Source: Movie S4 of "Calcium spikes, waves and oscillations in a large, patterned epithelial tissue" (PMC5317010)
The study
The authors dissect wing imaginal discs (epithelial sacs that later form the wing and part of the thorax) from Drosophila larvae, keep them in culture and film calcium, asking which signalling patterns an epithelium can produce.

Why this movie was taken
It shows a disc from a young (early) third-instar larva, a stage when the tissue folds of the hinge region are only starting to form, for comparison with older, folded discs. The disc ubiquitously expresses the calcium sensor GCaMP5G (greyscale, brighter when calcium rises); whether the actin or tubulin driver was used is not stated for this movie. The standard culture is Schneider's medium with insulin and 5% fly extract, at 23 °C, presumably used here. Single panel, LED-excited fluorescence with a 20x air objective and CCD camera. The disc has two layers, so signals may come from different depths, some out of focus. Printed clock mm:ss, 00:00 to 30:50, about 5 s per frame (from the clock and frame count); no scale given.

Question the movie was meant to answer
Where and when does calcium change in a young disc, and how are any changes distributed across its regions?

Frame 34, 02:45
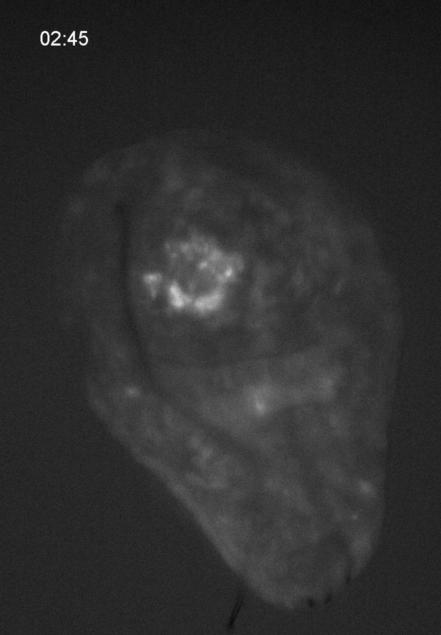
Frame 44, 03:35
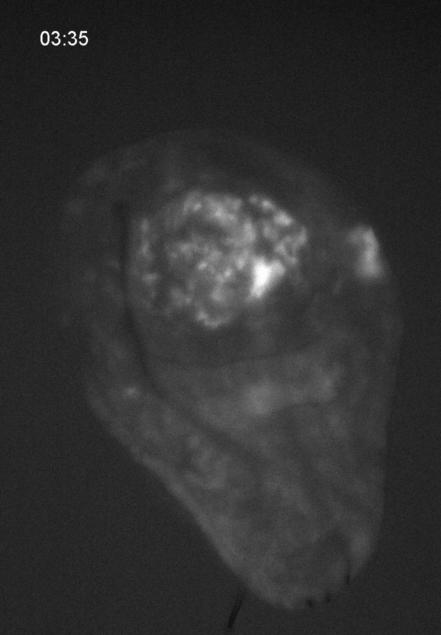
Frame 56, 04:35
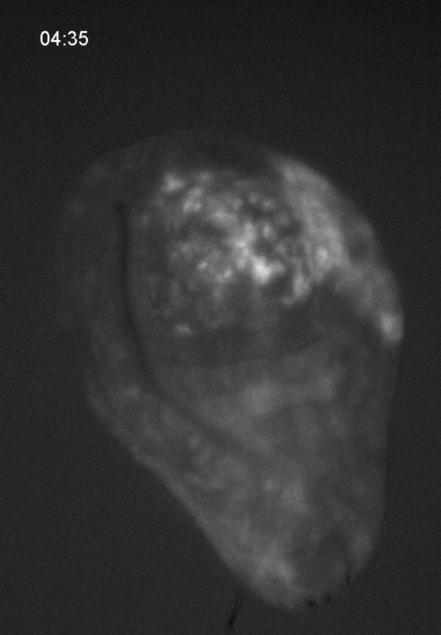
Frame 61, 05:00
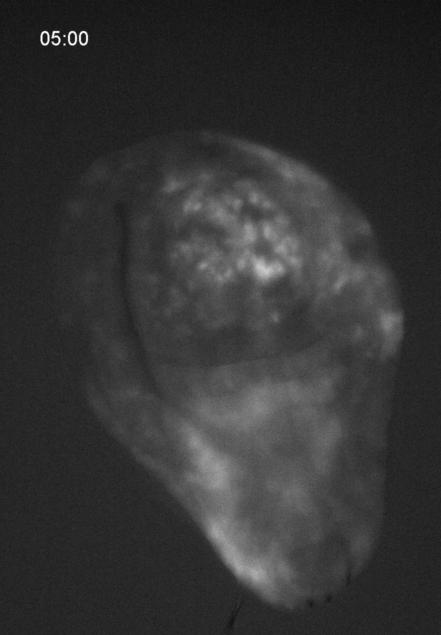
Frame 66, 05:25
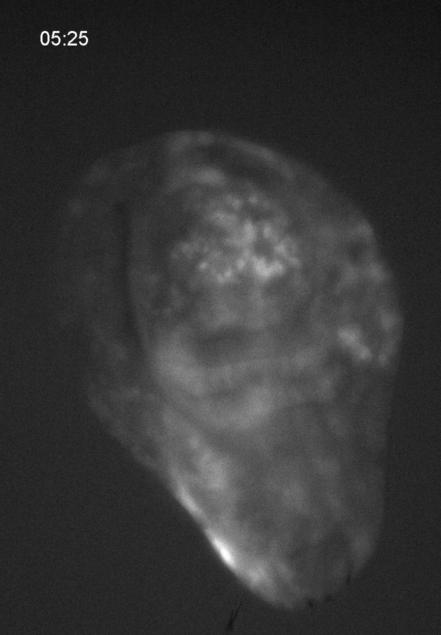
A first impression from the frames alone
The two pouch waves, 21 minutes apart, reuse the same start area, the same brightest cluster and the same last-recovering cells. Both waves start in the groove-side half of the pouch and grow into a ragged ring. In both, the brightest cluster sits at nearly the same place on the lateral, hingeward side (03:30-03:35 and 24:40). Both end as a small rosette or arc at nearly the same central spot (07:35-08:10 and 27:15). The notes treat the cluster and rosette as features of each wave and do not say that they recur. Inference: the response of each cell is partly a fixed property (IP3 receptor level, ER store size, coupling or clearance), not a random outcome of each wave. A fixed feature such as tissue thickness or both layers overlapping could also brighten the cluster, but it would not easily set the start site and the order of recovery.

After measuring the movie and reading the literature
Two calcium waves repeat nearly the same pattern
In one fly wing disc, two calcium waves 21 minutes apart light the same bright patches and fade last near the pouch centre, but start at neighbouring rather than identical spots; the source paper already reports repeating waves and explains stable bright patches by uneven amounts of the sensor.

Two mottled calcium waves cross the pouch of this young disc, from frames 26 and 278. Three limits come first. There are only two waves; sensor amount was never measured separately; and cells are not resolved, so "same cells" means same patches.

The brightest cluster is the firm part. It lies within about 2 px in both waves and ranks first of 26 spots each time. Peak maps correlate 0.92, and none of 23 rotated or reflected maps comes near. The start is less faithful: adjacent patches 35-40 px apart. "Same area" holds, "same cells" does not. Seven of eight last-recovering spots are shared, but most are simply the most central ones, and only four of eight are shared once broad out-of-focus light is removed. That correction also abolishes the apparent longer duration of the first wave.

The brightness pattern is probably ordinary. The authors attribute stable bright and dim patches to variegated driver and sensor expression, and their driver controls are patchy. The cluster is already among the brightest spots at rest. Against this, normalised rise also repeats and does not follow resting brightness; yet resting light mixes layers and background, so normalisation is imperfect.

The timing pattern is mostly geometry: starts in one area, collapse from the rim. Rotated or reflected maps match onset in 3 of 23 cases and recovery in 1 of 23, but duration in none. After allowing for position and arrival time, some repetition remains here (0.44-0.64) and in S1 (0.46-0.71), less in S7b (0.36-0.47), and not clearly in S10 (0.01-0.36). Fixed differences in calcium handling could explain this residue; so could sensor buffering or scattered light. No molecule was tested.

The source paper says that paths repeat with each oscillation and that waves within a disc often start near the same place (Figs 1 and S1). PMC4980486 likewise says the pattern is generally repeated per disc. The source figures viewed show single-point traces, kymographs and one front map, with no comparison of recovery between waves; its model draws trailing-edge fluctuations as random.

So the observation is largely real and mostly already described. What remains is narrow: a modest, disc-dependent repetition of recovery time. A co-expressed red marker, a ratiometric sensor and many waves per disc would decide whether it belongs to the cells or to the sensor.

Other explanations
1. Fixed local differences in calcium handling (IP3R, stores, clearance, coupling). FOR: fine duration 0.54 beats 23 of 23 rotated/reflected maps (max 0.42) and the adjusted value is 0.61 after removing broad light; S1 0.46-0.71. AGAINST: only 2 waves here; last-8 overlap falls to 4 of 8 after cleaning; S10 gives 0.01-0.36 adjusted and mostly negative raw values; scattered light and GCaMP buffering could both make duration repeat. No molecule was tested. About 0.3 as a real contributor.

2. Layer overlap or thick tissue brightening the cluster. FOR: higher resting light. AGAINST: during a later broad wave without mottled pouch activity the cluster rises no more than its surround (18 vs 20, frame 212); that this light is peripodial is inferred from its blur. Local columnar thickness or focus is not excluded. About 0.15.

3. Identical initiator cells. AGAINST: starts 35-40 px apart, 2 of 2 waves in adjacent patches. A broad excitable area remains possible. About 0.1.

4. Drift, splice or noise. AGAINST: small drift, no duplicates, different starts. Below 0.02.

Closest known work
Nearest opened: PMC5317010 (source): same repeating paths, near-same starts and stable patches explained by variegation. Left as new: only the wave-to-wave measurement of recovery and duration.

PMC4980486 (opened, passages): wing disc waves ex vivo; "per disc the spatio-temporal pattern of propagation is generally repeated", varying more among discs. Same phenomenon; no cell-by-cell recovery order in the passages read.

PMC8601605 (opened, passages): model with initiator and standby cells differing in PLC activity; same idea of heterogeneity, no test of recurrence in the passages read.

PMC4387530 (opened, passages): intrinsic variation of calcium transients, including half-width, in urothelial cells; no wave-to-wave recurrence in the passages read.

PMC4836367, PMC6180170 (search openings only): related by analogy.

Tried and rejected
Drift, duplicates and noise. Identical start cells. Out-of-focus layer as source of the cluster. Longer first wave as biology: vanishes once broad light is removed. Shifted-map null alone too lenient for centre-peaked maps, so rotation/reflection added. Neighbour-residual permutation ignores spatial autocorrelation; given little weight. Repetition of duration as a general rule: fails in S10. Five searches found no report of recurring recovery order, which does not establish absence. Not runnable here: independent sensor-amount measurement, staining, genetics.

